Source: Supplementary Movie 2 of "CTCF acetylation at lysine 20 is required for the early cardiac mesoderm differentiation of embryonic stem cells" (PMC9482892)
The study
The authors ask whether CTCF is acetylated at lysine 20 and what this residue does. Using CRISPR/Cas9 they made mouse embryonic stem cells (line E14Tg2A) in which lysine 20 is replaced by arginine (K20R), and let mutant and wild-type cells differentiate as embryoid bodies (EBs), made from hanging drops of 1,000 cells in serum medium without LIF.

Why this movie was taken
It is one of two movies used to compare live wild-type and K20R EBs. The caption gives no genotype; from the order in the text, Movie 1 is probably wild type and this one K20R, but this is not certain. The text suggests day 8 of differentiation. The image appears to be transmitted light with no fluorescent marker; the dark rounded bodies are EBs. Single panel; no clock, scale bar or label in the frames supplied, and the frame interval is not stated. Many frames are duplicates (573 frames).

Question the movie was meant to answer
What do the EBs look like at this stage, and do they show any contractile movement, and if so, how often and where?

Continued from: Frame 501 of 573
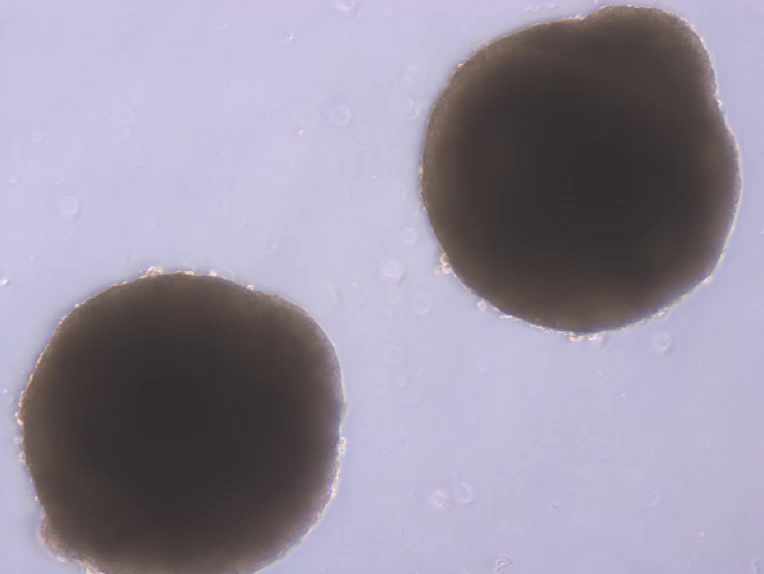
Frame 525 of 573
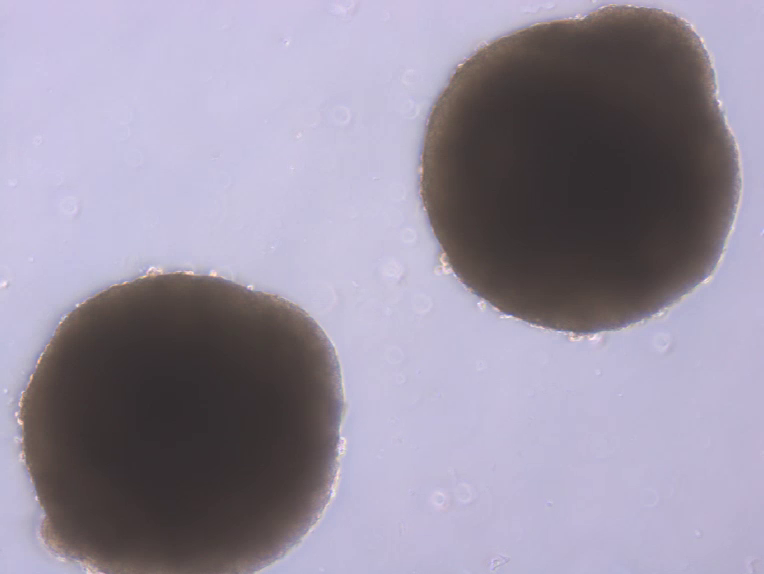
Neither embryoid body contracts detectably over this interval. The rounded cells along the budded body's upper rim keep their spacing and their seat on the margin, and the lobe, the bud and the seated lower clusters show no tug and recoil. Free specks still creep toward the budded body's side without reversing. Those above move more downward than sideways, while those below slide mainly sideways and bend upward as they near the gap between the bodies. The two streams converge, which suggests medium circulating by convection around passive tissue.

Mechanical silence need not mean electrical silence. In the early mouse heart, cells of the forming cardiac crescent show slow, unsynchronized calcium oscillations before they visibly beat, and blocking the sodium-calcium exchanger behind them impairs further differentiation [PMC5059139]. Cells at that stage could be present here without moving the surface. That is only a possibility: a body with no cardiac cells would look the same, and this interval, short if filmed near ordinary video speed, adds only modestly to the record of quiet.

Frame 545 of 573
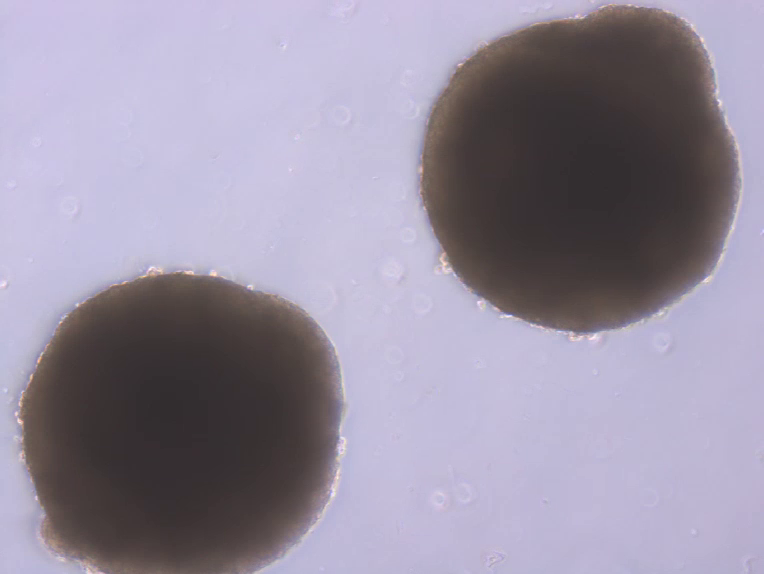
Neither embryoid body contracts over this interval, though both are jolted near its start. At frame 526 the two bodies shift the same way by about a third of a percent of their radius, and irregular smaller shifts follow over the next few frames. The bodies keep their shape and move together without being joined, so a disturbance of the dish or the recording is the likely cause. Along the lobed body's lower margin the seated clusters stay in register with the tissue, and free specks below keep creeping toward the budded body's side without reversing.

The smooth rims also reveal little about whether the steps before beating took place. In other mouse embryoid bodies, Wnt and Nodal signals first induce mesoderm, then an outer endoderm-like layer helps direct part of it toward heart, partly by secreting Wnt inhibitors. A cohesive surface could form even if that sequence failed, stalled or ran late inside. Mesoderm and early cardiac markers would show where it stopped; this added quiet, short if filmed near ordinary video speed, cannot.

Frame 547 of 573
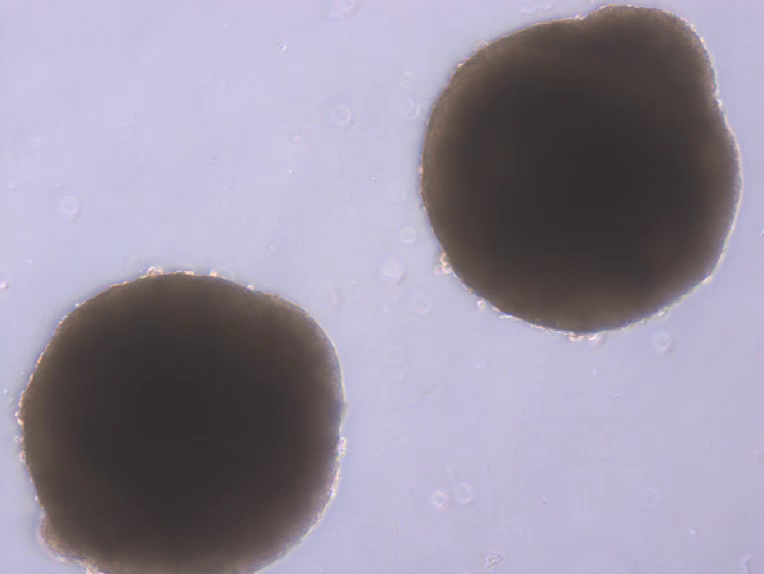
Neither embryoid body starts or relaxes a contraction across these three consecutive frames. The rounded cells along the budded body's upper rim keep their spacing and stay seated on the margin, and the lobe and bud hold their shape. Only a few free specks in the medium shift slightly. At ordinary video speed this is under a tenth of a second, shorter than a typical cardiomyocyte twitch and well within a normal rest, so it adds almost nothing to the case against beating.

The two bodies are similar in size, which fits their equal start of 1,000 cells per drop and suggests comparable net growth, the balance of division and death. In other cultures, embryoid body size affects the yield of cardiac cells, but proliferation and cardiac commitment can be uncoupled. Thick, well-grown tissue can therefore lack a beating patch, and its bulk does not show which lineages formed inside.

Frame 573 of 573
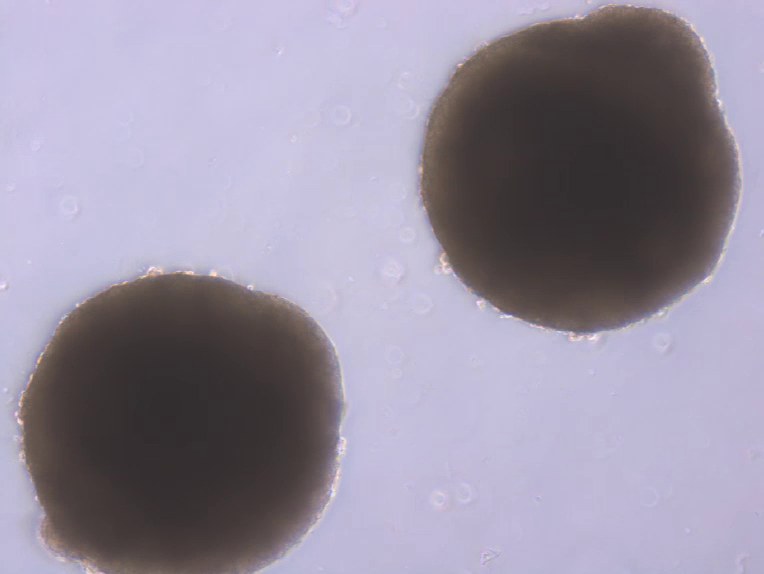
Both embryoid bodies end the movie as cohesive, thick tissues with no contraction and no lasting change of outline. The only net movements are passive-looking: the budded body has turned by a little over one degree in all, carrying its rim cells, and free specks still creep toward its side. There is no beat to count and no beating site. The companion movie, probably of wild-type tissue, shows what a positive looks like: its embryoid body lurches and recoils about every 33 frames. Rare, weak or deep beating remains possible here.

If these are K20R bodies, their stillness would fit absent, delayed or immature cardiomyocytes. In mouse embryos, deleting Ctcf in cardiac progenitors lowers expression of heart-development genes near predicted heart enhancers [PMC5591014]. Arginine keeps lysine's positive charge but cannot be acetylated, so the mutant may behave like permanently unacetylated CTCF, though it would also block any other lysine modification at that site. Weaker enhancer contacts at cardiac genes are therefore a guess worth testing, with matched wild-type counts, cardiac markers and chromatin data.

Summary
Mouse embryonic stem cells deprived of LIF leave pluripotency and differentiate together as adhesive, multilayered embryoid bodies. In other cultures, some inner mesoderm becomes cardiomyocytes, whose pacemaking, calcium cycling and gap-junction coupling produce visible beats around this age or later. CTCF-anchored loops could influence that path, but nothing here reports CTCF itself.

Two thick, cohesive bodies, one with a broad lobe and one with a small bud, kept the same shape from frame 1 to 573, and neither contracted rhythmically. Three lesser movements occurred. Both bodies jumped together now and then, most clearly at frames 82 and 526, by less than half a percent of their radius. Because they are not joined and kept their shape, a jolt of the dish or recording is the likely cause. The budded body turned steadily by a little over one degree while the lobed one did not. Free specks crept toward the budded body's side without reversing, which fits a weak current.

No clock is given. At ordinary video speed, the movie would last about 20 seconds, too brief for growth or differentiation.

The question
The bodies are compact and opaque, with mostly smooth rims, attached rounded cells and no obvious large cyst. Followed frame by frame, their margins show no repeating contraction, so there is no rate or site to report.

The companion movie, probably wild type, shows what a positive looks like: its single embryoid body lurches and recoils 12 times in 399 frames, about every 33 frames, by nearly one percent of its radius. At the same frame interval, a repeating whole-body shift one tenth that size would have stood out in both bodies here.

The movie answers the question for these two bodies: no regular contraction that moves the margin. It does not exclude rare, weak or deep beats. With uncertain genotypes and one companion body, the contrast is suggestive but cannot show that K20R impairs cardiac differentiation. It could also be delay: in one other protocol, bodies kept floating for 8 days and then plated first beat on day 12 [PMC5347996].

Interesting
First, some cells and one body moved slowly without beating. A pale cell below the lobed body slid two to three of its own widths toward a rim cluster between frames 1 and 573, and another rim cell slipped about one width the same way; flow carrying shed or dying cells is likely. The budded body's turn is harder to explain, because its rim moved against the specks drifting past its facing side. Uneven contact with the dish or flow at another depth are guesses. Viability dyes and tracking with flow stopped would test these.

Second, the lobe and bud persisted without beating. In c-Jun knockout embryoid bodies, a bulge on an otherwise smooth sphere was the part that beat [PMC10729424], so a bulge can mark cardiac tissue. Here they could equally be fused aggregates or uneven growth. Their presence is certain, their meaning a guess. Sectioning for cardiac troponin and other lineage markers would separate these.

Third, both bodies are almost uniformly dark, while the companion body has paler patches inside, perhaps thinner tissue or cavities. Other hanging-drop embryoid bodies become cystic during ten days of culture [PMC3994041]. Endoderm or cavitation could be delayed here, or cavities could hide in the opaque cores. Confidence is low with so few bodies. Sections stained for endoderm, laminin and cleaved caspase-3, in both genotypes over several days, would test this.

